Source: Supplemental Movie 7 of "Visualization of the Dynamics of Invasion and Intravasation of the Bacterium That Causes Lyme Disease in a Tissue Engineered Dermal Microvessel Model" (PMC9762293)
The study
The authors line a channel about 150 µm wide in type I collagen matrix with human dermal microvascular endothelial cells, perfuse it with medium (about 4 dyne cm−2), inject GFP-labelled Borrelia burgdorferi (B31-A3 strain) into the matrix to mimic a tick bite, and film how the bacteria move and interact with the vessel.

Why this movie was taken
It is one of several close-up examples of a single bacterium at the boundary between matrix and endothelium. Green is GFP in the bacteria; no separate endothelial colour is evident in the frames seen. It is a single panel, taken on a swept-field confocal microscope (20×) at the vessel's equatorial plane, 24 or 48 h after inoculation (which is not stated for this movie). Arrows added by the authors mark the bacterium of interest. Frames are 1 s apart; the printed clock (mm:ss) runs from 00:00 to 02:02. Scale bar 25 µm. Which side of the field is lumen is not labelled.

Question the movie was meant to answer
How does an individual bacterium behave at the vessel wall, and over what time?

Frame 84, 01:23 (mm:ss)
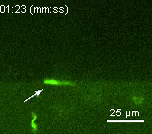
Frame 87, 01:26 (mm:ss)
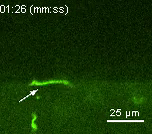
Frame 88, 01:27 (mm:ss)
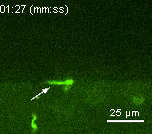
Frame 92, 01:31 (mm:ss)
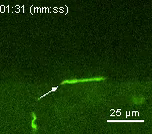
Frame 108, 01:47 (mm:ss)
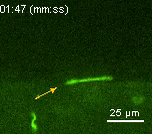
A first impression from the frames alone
The apparently emerged cell slides back 6 to 8 µm before coming to rest, so full crossing may be later than first emergence. Seen: with its far end already off the wall, the whole cell slips back toward the matrix-side end by 01:35, then returns by 01:38 and stops. If the free end points downstream, the slip is upstream. Inference: at about 4 dyne/cm2, medium a few micrometres off the wall should move at hundreds of µm/s, so free swimming cannot explain the backward slide. The rear was probably still held beneath or between endothelial cells, where it could grip and pull the emerged part back. Emergence would then be reversible and have two stages, with a threshold when the last gripped length exits.

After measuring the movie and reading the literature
Lyme bacterium pulls back after entering a vessel
In 3 of 5 filmed crossings, including this one, a Lyme disease bacterium already protruding from the vessel wall slid back towards or into the wall before coming out again; what pulls it back, and any point of no return, are untested.

A bacterium entering a blood vessel might be expected to be swept away once its front end is in the stream. Here it goes backward first.

Seen in this movie, once in one cell: between 01:33 and 01:35 a spirochete about 30 µm long, its far end off the wall, slides back 7-8 µm and is out again by 01:39. Length is conserved and a still spirochete nearby does not move. It rests for about 14 s, steps 3-4 µm outward and vanishes within one second.

The first reader's slide is real. The interpretation stands only in part. At the deepest withdrawal the rear 14 µm lies flat along the wall while the bend stays in place, as if the body ran through one opening. This holds in frames 95-96, but frame 97 and points further along fit a simple shift as well or better. The free end stands only 2-3 µm above the wall edge and the cells are unlabelled, so this movie alone cannot prove that the body was in the lumen.

The labelled movies carry that point. In S6 some 31 µm of body lies beyond the endothelial label; about 12 µm remains a second later, and 31 µm again after that, with nearly the same exit position. In S4 the body is on the lumen side, drops to the wall for four frames and re-emerges. S5 is ambiguous, and the direct crossing in S3 shows no withdrawal. The count is 3 of 5 movies, all chosen as examples by the authors, so it is not a rate.

The proposed threshold, release when the last gripped length exits, is not supported. S7 fits it, but S6 withdraws with only 1-4 µm left in the layer and is lost after a frame with about 4 µm there, and S3 is lost within a second of having about 11 µm inside. Grip, motor reversal, and the state and direction of flow are untested.

The paper reports back-and-forth motion before crossing and a rear tether after it, with motor reversal as a suggestion. Its figures show no withdrawal after emergence. Its caption calls the cell stationary and fully across from the orange arrow, which appears mid-excursion.

Moriarty and colleagues already described spirochetes shuttling and then bursting free while leaving mouse venules. What remains new is the same behaviour on the way into a perfused vessel. Tracer beads with labelled junctions would test the cause.

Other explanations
1. The cell is still beneath or within the endothelium, so this is more crawling at the interface. For: low height, no label. Against: Figure 3d puts the resting body on the lumen side of a phase-image line, for the resting phase only. About 18%.
2. Fully luminal cell held by a sliding surface adhesion near its rear. For: this also fixes a point, and withdrawals in S6 start with almost the whole body beyond the label. Moriarty 2008 invokes displaced adhesions. Against: in S6 frames 30 and 34 a long part lies in or below the layer. About 10%; may act together with the best explanation.
3. Flow off or pulsing. Against: irregular recurrence in S6, sudden losses. Untested, since flow was not measured. Under 5%.
4. Drift, splice or compression. Against: static object steady, clock continuous. Under 2%.

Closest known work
Nearest: PMC2408724 (Moriarty 2008; opened at matching passages). Spirochetes leaving mouse venules show a long middle phase of reciprocal translation with little net gain, end trajectories plotted, then burst free; ascribed to partial adhesion of the middle or lagging part. Same: reversible, staged, motility-driven crossing with sudden release. Left as new: the same shuttling when entering a perfused vessel, in 3 of 5 movies of this model, at 1 s resolution.
PMC9762293 (source; opened): rear tether and suggested motor reversal, no withdrawal described.
Opened at keywords only, nothing matching in passages seen: PMC12061299, PMC4686178, PMC11792520, PMC12546650 (static electron microscopy).
PMC2542414: abstract only.

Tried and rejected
Drift and splicing: rejected. Release threshold: tested in S6 and S3 and not supported; S5 lengths broke up near the wall and S4 was too blurred. Fixed path against rigid shift in S7: holds only near the opening and not in frame 97. Whole-body rigid-shift fits left residuals similar to the fixed-path fit and did not decide. Failed measurements: first S4 fraction used the wrong wall height (37), redone (39); first length run masked out bacteria overlying the label (41), redone (44); S5 lumen signal mixed with a nucleus (37). Frames 9-14 tilts too small to call emergence (16).

